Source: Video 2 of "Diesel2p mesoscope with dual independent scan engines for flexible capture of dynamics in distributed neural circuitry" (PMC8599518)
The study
The authors build a two-photon microscope with a large field of view (about 25 mm²) and two independent scan engines, and test it on beads and on the brains of living mice through a cranial window. Each beam path has a deformable mirror that can shift the focus or act as adaptive optics (AO), correcting optical aberrations.

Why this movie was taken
It is a test of the AO as an aberration corrector. The correction is set by adjusting Zernike modes and depends on location. The sample is most likely cortex of an awake transgenic mouse with the calcium sensor GCaMP6s in excitatory neurons (brighter when calcium rises); the movie's caption does not give genotype, depth or position. Single grey-scale panel; a label above the image reads "AO OFF" or "AO ON". Field 659 x 535 µm, acquired at 30 frames/s and displayed at 5x real time; no clock is printed. Scale bar 100 µm.

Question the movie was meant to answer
Does the image of the tissue and its fluorescence signals differ between AO off and AO on, and if so how?

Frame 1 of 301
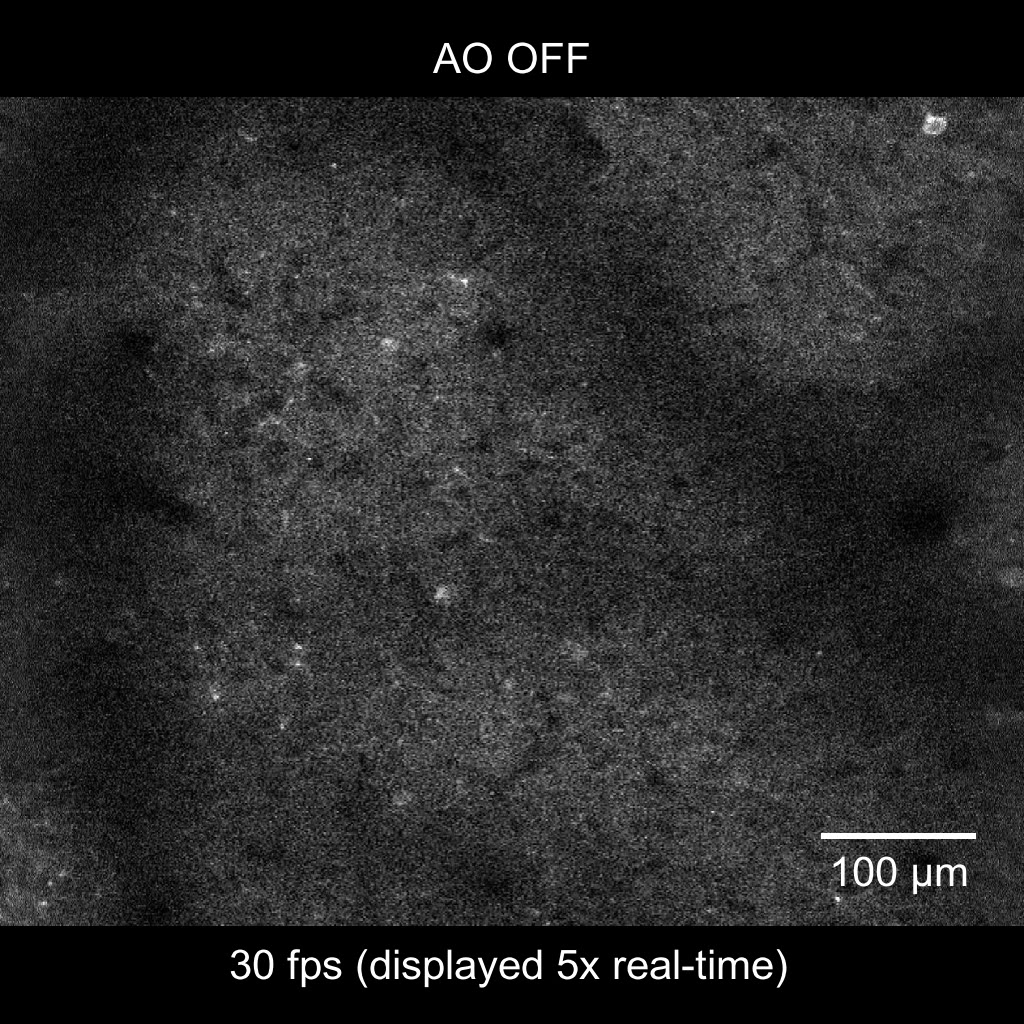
The tissue is probably layer 2/3 or nearby cortex of a living mouse, in which excitatory neurons carry GCaMP6s. When such a neuron fires, calcium enters through voltage-gated channels, binds the sensor and brightens it; with GCaMP6s the glow rises over roughly a hundred milliseconds and decays over a second or so, so spiking appears as slow flashes. Cell bodies sit in neuropil, a felt of dendrites and axons whose pooled calcium gives a diffuse haze, and blood vessels supply both.

At this moment most neurons look quiet or are unresolved: only a few somata stand out, one near the upper right corner with a bright rim and a darker centre, as expected when the sensor is kept out of the nucleus, and a few points and short streaks are probably dendrites or axons. Small dark spots in the neuropil may be unlabelled or dim cell bodies. The broad dark bands are probably shadows of surface vessels, whose blood absorbs and scatters light, rather than silent cortex.

Correction is off, so aberration may be spreading the focus and mixing soma signal with neuropil. The test is whether AO makes the same cells and their transients stand out better. One frame cannot separate active cells from constantly bright ones.

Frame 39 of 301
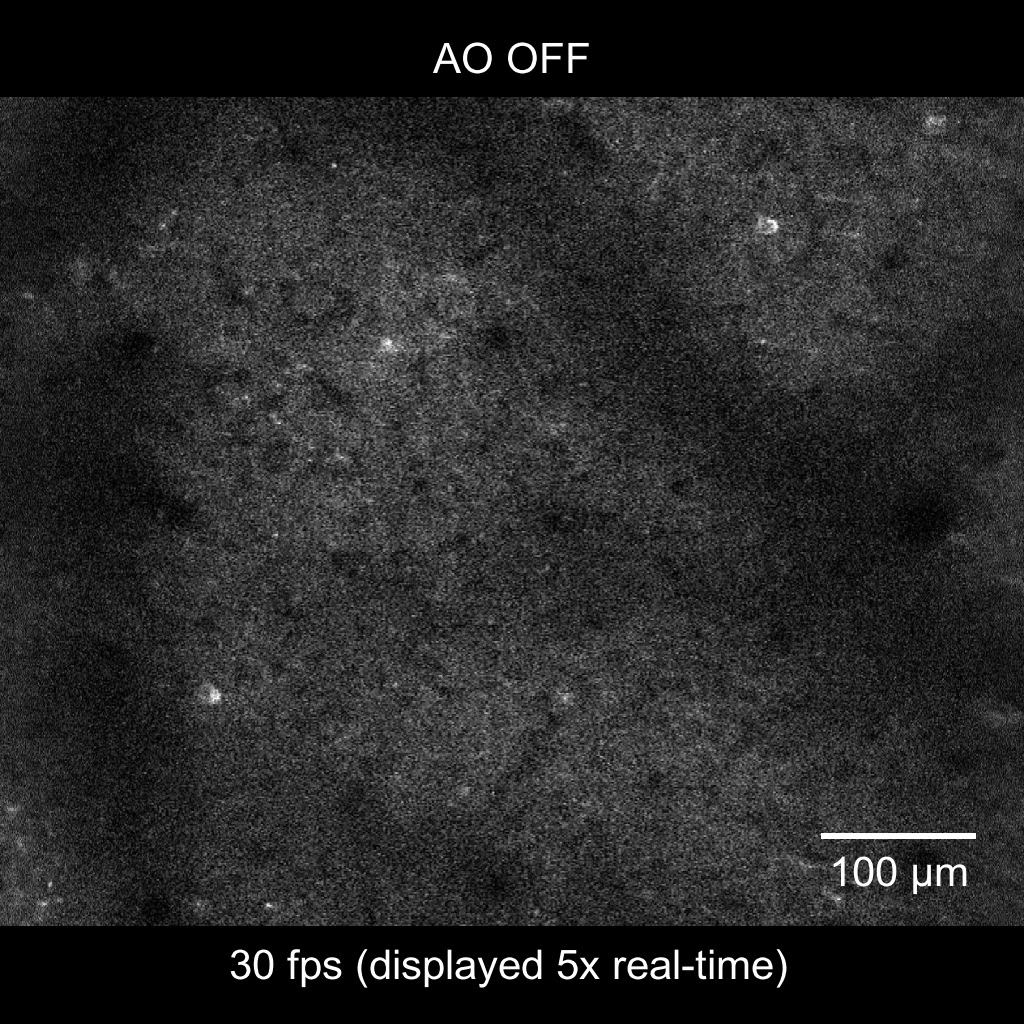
The cortical neurons are firing in brief, separate bouts, and their calcium transients now separate active cells from constantly bright ones. Two somata in the left-central neuropil glow early and then fade. A larger group follows, overlapping in time: one soma in the upper centre and one at the lower left stay bright across several samples, while others light for less time. The upper-right corner cell dims, flares again and dims, so its earlier brightness was activity. By the current frame most of the group has faded, and a ring-shaped soma near that corner cell is bright. If playback is 30 frames/s, this spans about six seconds, so the second-scale decays fit GCaMP6s.

A thin process lights alongside the group, probably a dendrite or axon carrying calcium. Shared input or arousal might explain the overlap. Tissue movement through focus is less likely, because the dark vessel shadows hold still and cells peak at different times. Even without correction, strong somatic transients are detectable.

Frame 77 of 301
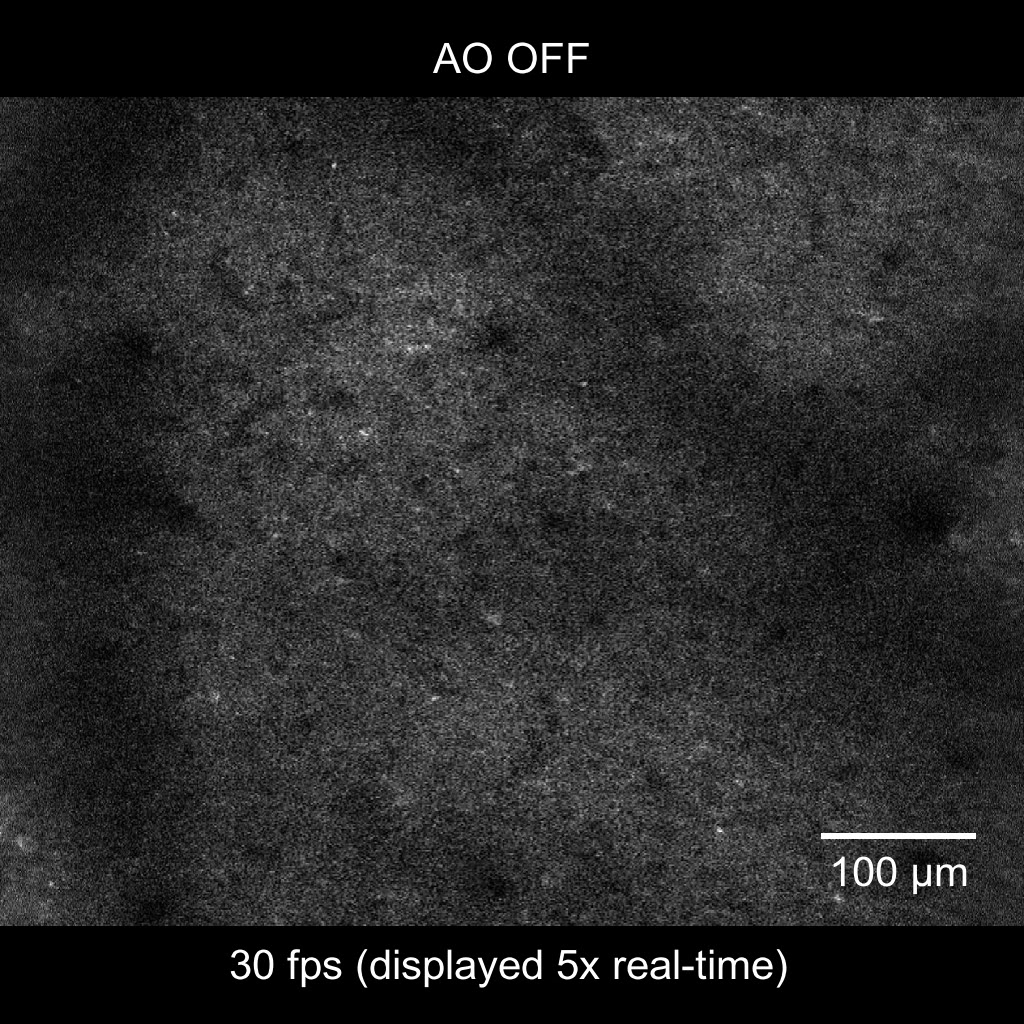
The cortical neurons fire a second widespread bout and then fall nearly silent. About a second after the last group faded, somata hundreds of micrometres apart light within half a second of each other: the corner cell, one at the top edge, one in the central neuropil and several near the left edge, together with a branched process in the left neuropil. More cells are active together here than in the first bout, so shared input or arousal again seems likely.

The members then decay at their own rates. The ring-shaped soma had already lost its glow within about a second. The corner cell stays bright for at least two seconds and fades over the next two or three, which outlasts a single brief transient, so it probably fired a train of spikes. Another soma deeper in the same patch flashes and is almost dark a second later, suggesting a shorter burst. The central soma dims, glows again weakly, and as it decays a neighbour about 40 µm away lights briefly; their order alone does not show that one drives the other. The branched process fades within about a second.

By now only faint somata and small puncta remain over a persistent neuropil haze. Correction is still off, so this lull is a poor baseline: fewer visible cells here reflects mainly less activity.

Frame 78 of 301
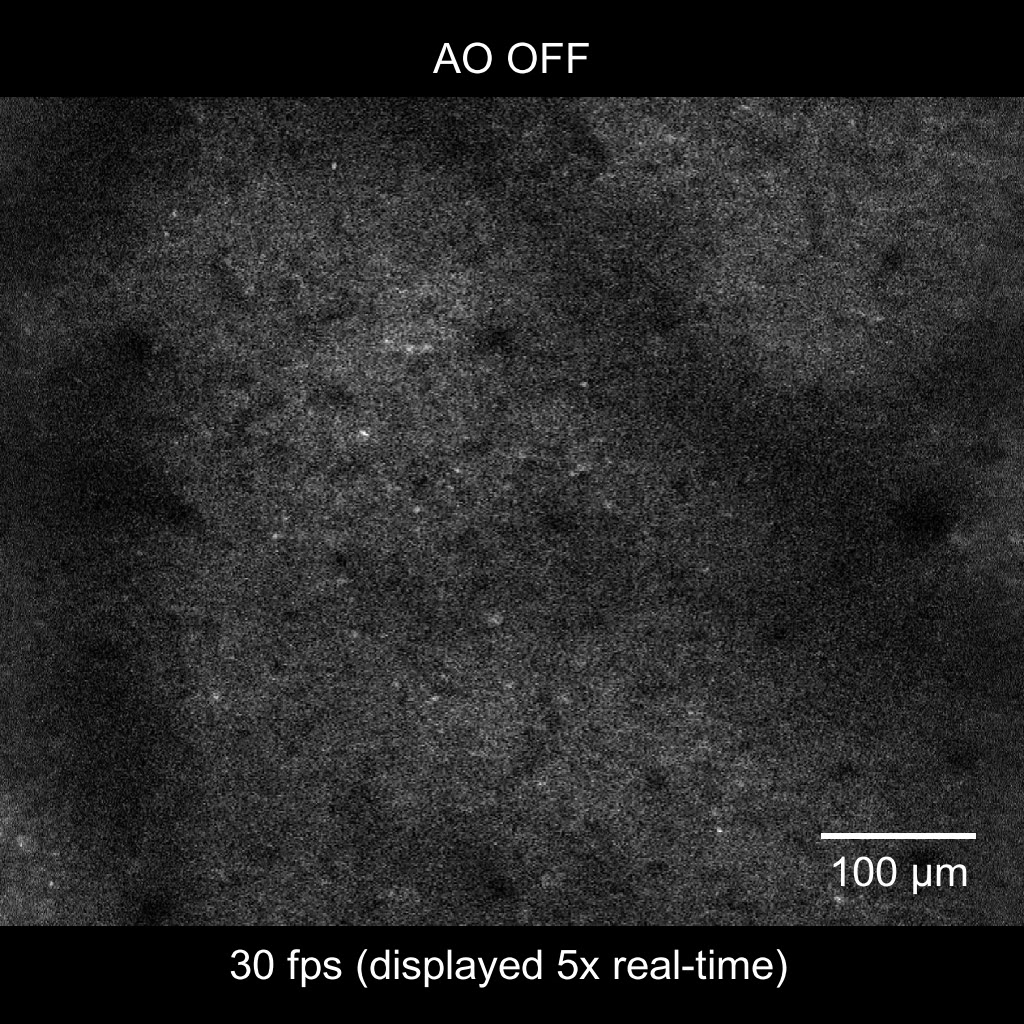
The cortical population stays in its lull, with no soma starting a clear calcium transient. If playback is 30 frames/s, only about a sixth of a second has passed. That is long enough for GCaMP6s to begin rising after a burst, but too short for an existing transient to decay far, so the quiet shows only that no strong new burst has become visible yet.

A few puncta in the left-central neuropil look slightly sharper or brighter, and the short beaded streak above them persists in place. These are probably dendrite or axon segments, or dim cells cut at their edge. The differences are no larger than single-sample photon noise or a slight focal shift would give, so they cannot be read as local calcium entry. The vessel shadows and the neuropil haze are also unchanged, and correction is still off.

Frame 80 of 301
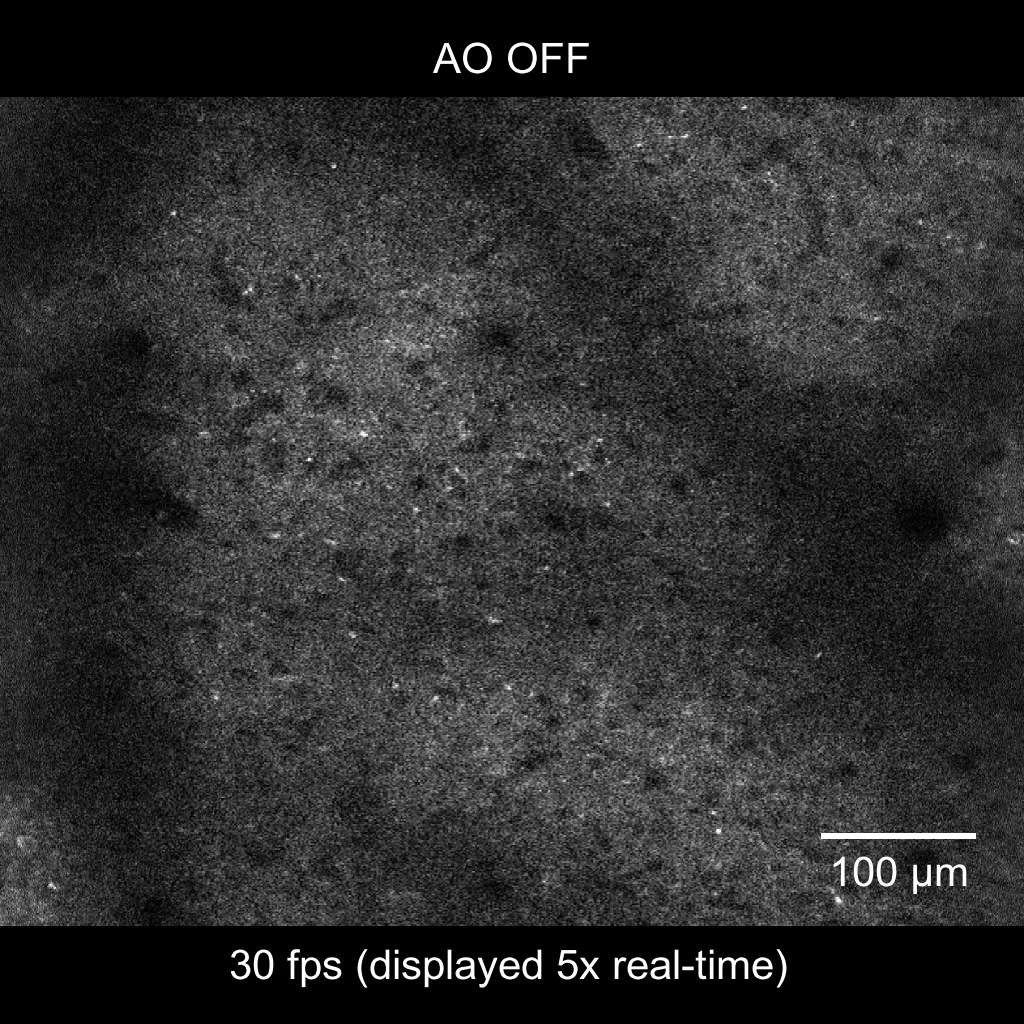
The neurons probably have not changed their activity; what has changed is how well their structure is resolved and how strongly the neuropil glows. Within about a third of a second, puncta and short processes tighten across the whole neuropil, and many dark spots about 10 µm wide deepen between them, probably quiet somata or their sensor-free nuclei. A blurred spot in the lower centre shrinks to a compact point in place. The haze in the central neuropil gains about a sixth, while a vessel shadow gains only about a twentieth, so the display has not simply been turned up. Calcium entry would brighten particular cells or processes, but could not sharpen dark and bright structures together, and no soma starts a clear transient.

The likely cause is the AO correction beginning to act before the label, still "AO OFF", catches up. A tighter focus probably excites the sensor more efficiently as well as resolving it better. A focal shift could contribute, since the beaded streak in the left-central neuropil fades while other processes emerge, so the plane may not be identical. The gain begins only after frame 78, so the small differences there were probably noise. Vessel shadows stay broad and dark, as expected if blood blocks light.

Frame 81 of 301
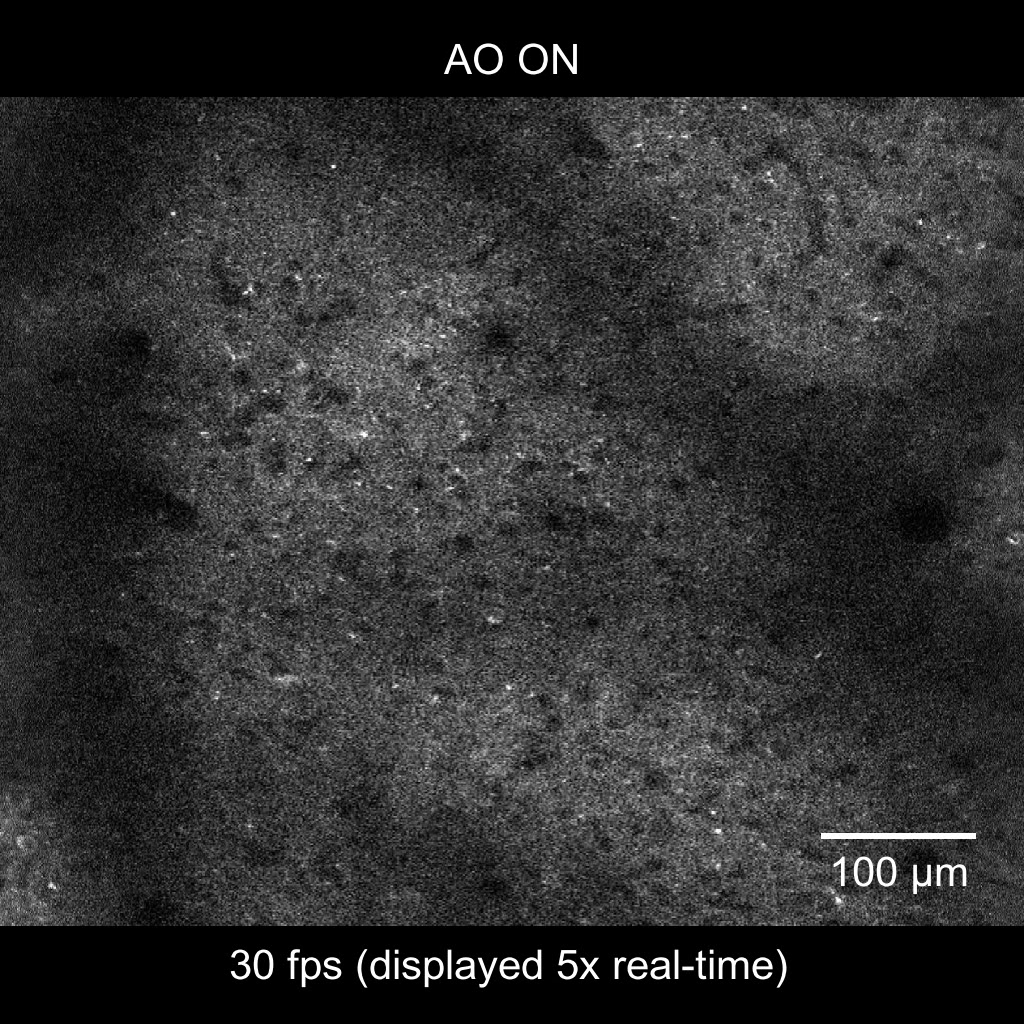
The cortical neurons stay quiet, and their surroundings become easier to resolve as the label changes to "AO ON". This supports the earlier reading that the sharpening came from the correction rather than from calcium. The neuropil haze is now about a quarter brighter than at frame 78, reached in three similar steps; each displayed sample seems to blend about three neighbours, so the correction itself may have switched at once. The vessel shadow has brightened far less, so the haze gain is mostly sensor fluorescence from lit tissue.

The structural gain is now clearest in the upper-right neuropil. Dark, rounded gaps about 10 µm wide, probably resting somata or their sensor-free nuclei, stand out there, and puncta tighten where they already lay. A narrow dark curve through that patch, only hinted at before, is now traceable over tens of micrometres. It is probably a capillary, since blood carries no GCaMP. With a tighter focus, less neuropil signal would spill into such small unlabelled spaces.

A short process in the lower-left neuropil and a small curved rim in the lower centre also look brighter. One sample cannot tell calcium entry from better focus or a slight plane shift. No soma starts a clear transient, so the effect of AO on activity signals is still untested.

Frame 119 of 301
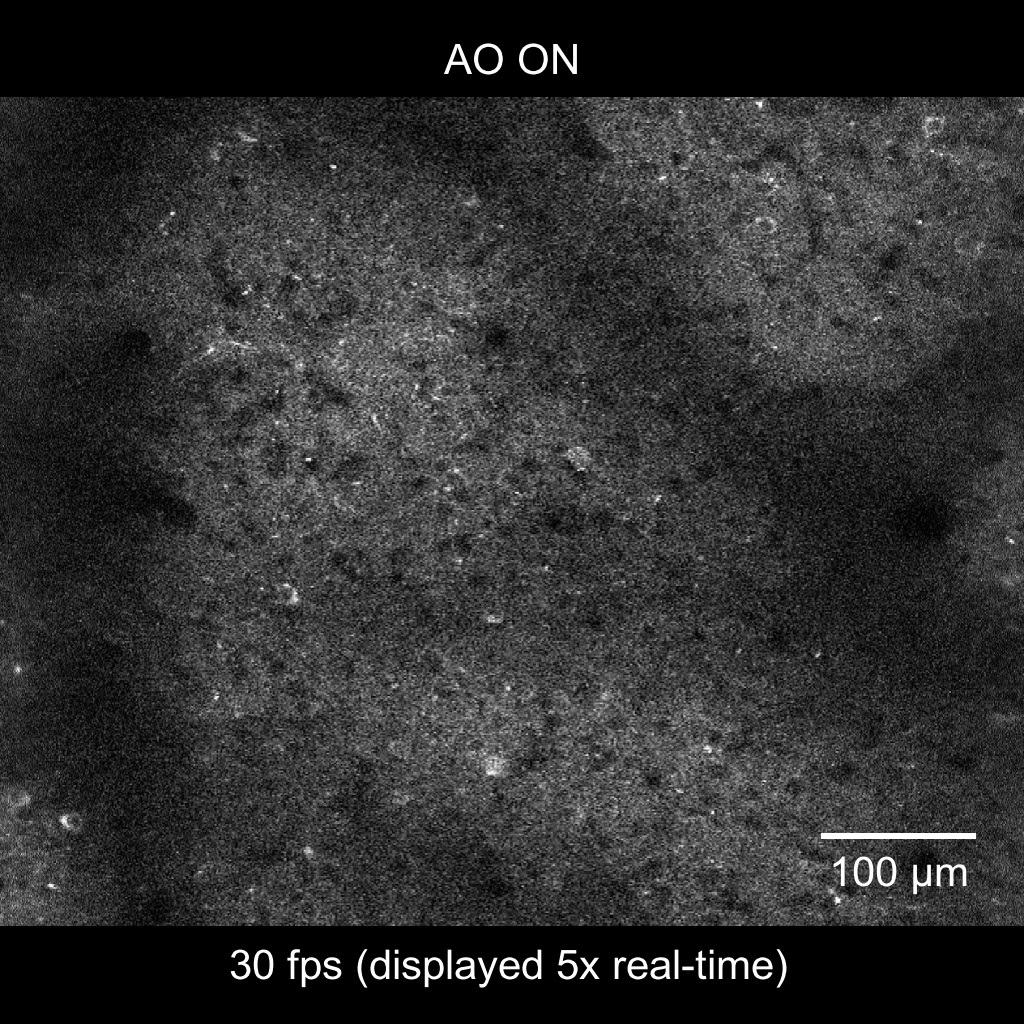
The cortical neurons leave their lull with a widespread bout of firing, giving the first strong calcium transients under AO. If playback is 30 frames/s, this spans about six seconds. For most of it, activity is sparse: one ring-shaped soma at the lower edge flashes and is gone about a second later, and a short process in the left-central neuropil glows, dims and flares again.

Then, within about a second, a branched process roughly 100 µm long, probably a dendrite, lights in the left-central neuropil along with many puncta and several distant somata. A second later the process has largely faded, while the corner cell and a lower-left ring stay bright and new somata appear centrally. The spread suggests shared input or arousal. A focal shift is less likely, since the dark gaps mostly hold their places.

Active somata now show clear rims around dark nuclei, and fine branches are traceable, as expected with less neuropil mixed in. Because firing differs between periods, brightness alone cannot be credited to AO.

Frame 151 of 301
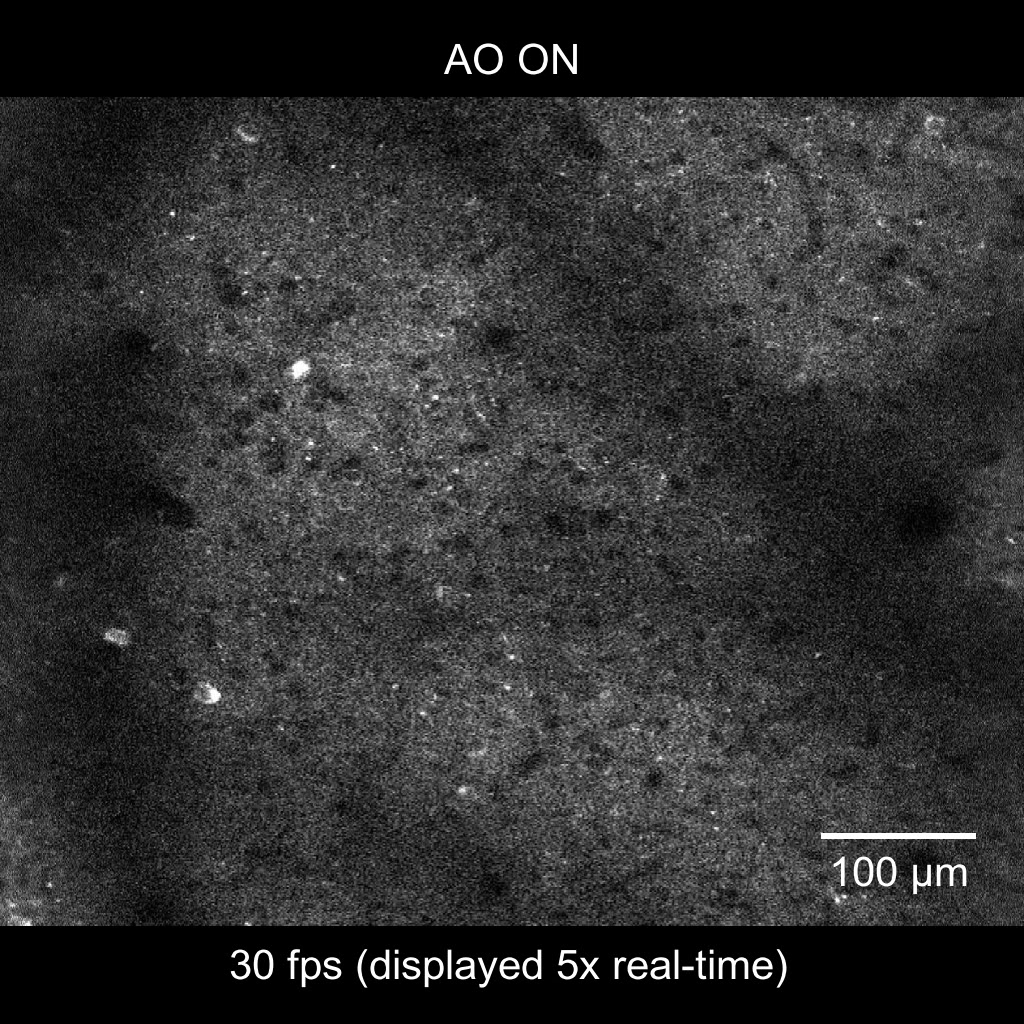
The cortical neurons fire in two waves a little over two seconds apart (if playback is 30 frames/s), then most fall quiet. In the first, fine processes in the central neuropil and ring-shaped somata in the upper-right patch light, followed by central and lower-left cells. After a partial lull, the second wave recruits cells hundreds of micrometres apart, including the corner cell, again suggesting shared input or arousal.

One left-central soma goes from undetectable to the brightest in under a second and still glows nearly two seconds later, while the branched process beside it, which already lit in the bout before frame 119 when this soma was dark, fades within one. In cortical neurons, calcium signals rise and decay more slowly in somata than in dendrites (PMC6974354), though thin processes also sink into noise sooner. The soma looks filled, probably from display saturation or a cut missing the nucleus. A lower-left soma brightens again, so it probably fired repeatedly.

Another soma flares inside the dark left band, supporting the vessel-shadow reading: cortex there is active but dimmed, a loss AO cannot fully restore.

